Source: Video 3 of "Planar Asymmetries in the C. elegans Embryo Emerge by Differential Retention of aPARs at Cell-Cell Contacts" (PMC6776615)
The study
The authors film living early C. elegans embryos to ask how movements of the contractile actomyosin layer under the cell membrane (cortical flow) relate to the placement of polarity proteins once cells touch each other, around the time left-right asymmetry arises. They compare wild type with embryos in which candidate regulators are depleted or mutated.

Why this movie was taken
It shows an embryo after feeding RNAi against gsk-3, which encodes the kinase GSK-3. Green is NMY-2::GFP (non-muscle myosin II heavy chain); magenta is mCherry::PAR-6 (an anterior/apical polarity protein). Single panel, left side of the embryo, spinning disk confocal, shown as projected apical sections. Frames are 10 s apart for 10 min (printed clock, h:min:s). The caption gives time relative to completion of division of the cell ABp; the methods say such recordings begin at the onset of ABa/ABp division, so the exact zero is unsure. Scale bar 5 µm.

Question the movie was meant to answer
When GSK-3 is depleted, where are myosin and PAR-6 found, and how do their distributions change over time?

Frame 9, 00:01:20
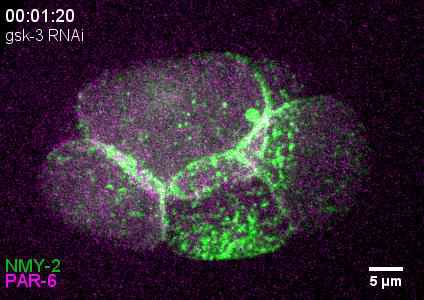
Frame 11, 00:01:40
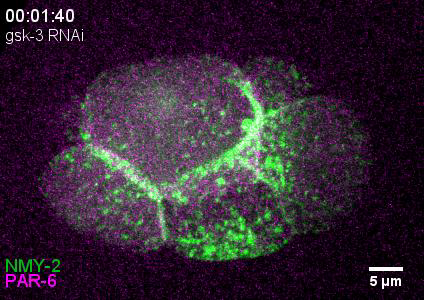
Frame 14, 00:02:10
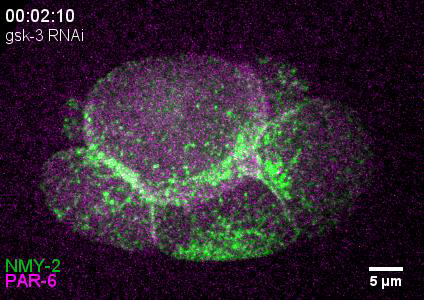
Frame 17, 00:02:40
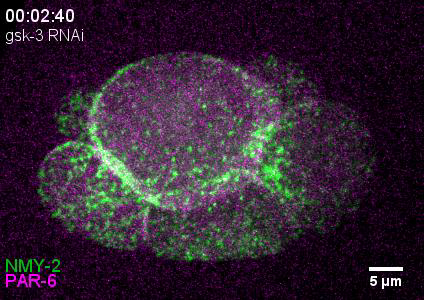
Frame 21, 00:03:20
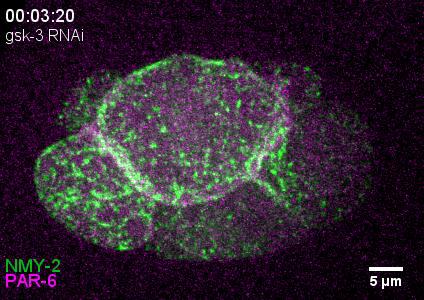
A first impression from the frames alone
Myosin moves off the ABpl–EMS contact and leaves PAR-6 behind. Seen: the mixed PAR-6/NMY-2 zone separates into layers. A row of NMY-2 foci lies toward ABpl's middle, and a PAR-6-rich, myosin-poor fringe stays against EMS. By frames 18-19 the foci row is several µm inside the margin while the fringe stays at the edge. The earlier notes describe the myosin band loosening and report PAR-6 staying at contacts, but not this separation as an event. Inference: weak flow may not be the whole defect. Some myosin does leave the contact, yet PAR-6 does not follow, so GSK-3 may be needed to release PAR-6 from the contact or couple it to moving cortex. The main alternative is an oblique contact re-tilting so that its two edges project apart.

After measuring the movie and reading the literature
Tilted cell contact probably mimics myosin leaving PAR-6
In one worm embryo depleted of GSK-3, a row of myosin seems to peel off a cell contact and leave the polarity protein PAR-6 behind, but the row was farther from the edge before this point and moves back toward it with PAR-6, as a contact tilting in a flattened image stack might look.

The test that would settle this, an unprojected stack with a membrane marker, cannot be run here, and there is only one gsk-3 movie with both markers. What follows separates what is seen in that one embryo from what is inferred.

The claim is that, in frames 13-19, myosin pulls off the ABpl-EMS contact and leaves PAR-6 behind, so GSK-3 may release PAR-6 or couple it to moving cortex. The picture is partly right: in frames 13-18 the outermost 0.9 µm is poor in myosin while PAR-6 there exceeds the interior. The motion is not. The contact splits into a two-rimmed band earlier, in frames 5-8, reaching 4.3 µm. The myosin row then returns: 4.3 µm (frames 8-10), 2.8 (13-15), 2.6 (17-19), and the edge by frame 23. It closes in 3 of 3 thirds at first, then 2 of 3. PAR-6 fills the band and narrows with it in 2 of 3 thirds; in the posterior third the two are uncorrelated.

I infer, at about 60%, that a tilted contact face widens and narrows in the projection. All 3 ABpl contacts broaden between frames 4 and 9, and both markers gain total signal as the band opens. Against this, wild type (1 of 1) shows no such band, the P2 contact does not close in step, and the rim's own dorsal speed, about 4.5 µm/min, could be real flow; an earlier speed argument of mine is withdrawn. Foci farther inside drift inward at about 1.7 µm/min, with low correlation. Weak flow plus PAR-6 retention is therefore a serious rival (30%), and both may act.

The GSK-3 inference fails in 2 of 2 scorable controls. In wild type, edge myosin falls from 115 to 66 between frames 7 and 14 while PAR-6 only goes from 139 to 129; pac-1 behaves alike. This meets the first reader's own refutation condition, for one wild-type embryo.

The source paper already reports unmixing, PAR-6 retention at somatic contacts, and weak, dorsally biased gsk-3 flow. Fig. S3A shows foci inside a ventral PAR-6 line, and Fig. 8 draws the GSK-3-depleted contact with myosin layered inside PAR-6. What is left as new is the widening and narrowing of one band in one movie, probably geometric. A true inequality of myosin between the two rims is possible but untested.

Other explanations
1. Real but weak myosin flow plus ordinary PAR-6 retention at contacts (about 30%; may act with tilt). For: reported gsk-3 flow 2.1 µm/min with dorsal bias; foci at 3.8-7.5 µm shift inward 0.29 µm per 10 s; rim speed in frames 5-7 is not beyond cortical flow; Fig. 8 and S3A show PAR-6 at the contact with myosin inside it. Against: in the claimed window the row closes or stalls; when the band opens PAR-6 widens with it rather than staying behind.

2. GSK-3-specific failure to release PAR-6 or couple it to cortex (about 4%). For: contact PAR-6 stays while edge NMY-2 is low. Against, 2 of 2 controls: wild type frames 7 to 14, edge NMY-2 115 to 66, PAR-6 139 to 129; pac-1 frames 3-10, NMY-2 89 to 54, PAR-6 169 to 146. In wild type the myosin track reaches 5.1 µm (search limit) while the PAR-6 border stays at 1.0-2.4 µm in frames 7-16. FRAP, the direct test, cannot be run.

3. ABpl lamella over EMS, as in pac-1 (about 5%). For: edge moves ventrally about 3.5 µm, frames 5-13; pac-1 also has a wide PAR-6 band. Against: the band narrows while the edge still advances; no lobe seen.

Noise, bleaching or repeated frames as sole cause: about 1%.

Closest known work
Nearest, opened: PMC6776615 (source). Same: markers, cell, gsk-3 RNAi; PAR-6 retention at contacts, PAR-6/NMY-2 unmixing, and a gsk-3 model with myosin inside PAR-6 (Fig. 8). Left as new: only the transient widening and narrowing of the ABpl-EMS band in one movie, probably geometric. PMC7394549 (opened, passages only): chiral flows skew AB-lineage divisions and reposition cells; no gsk-3 or contact-layering result in those passages. PMC8484649 (abstract only): Wnt-controlled flow in EMS. Anderson 2008 and Chan & Nance 2013 seen only as cited.

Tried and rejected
Per-pixel ratio maps: compressed colour unreliable. Global-maximum tracking: jumps to 5.44 µm at frames 18 and 20; replaced by continuity tracking, which changed the frame 13-19 slope from +0.147 to -0.089 µm/frame, so that trend depends on tracker. The continuity tracker penalises jumps and stops at 5.2 µm. PIV positive control: wild type gives 0.44 µm per 10 s inward at 3.8-7.5 µm, but 10 s sampling underestimates speed and correlation is low (0.37). Opening-speed argument for tilt: withdrawn. Contact widths at ABal and P2: endpoints by eye, P2 baseline raised by bright P2 myosin. Video 9 gsk-3 panel and cdc-42 PAR-6: too dim.

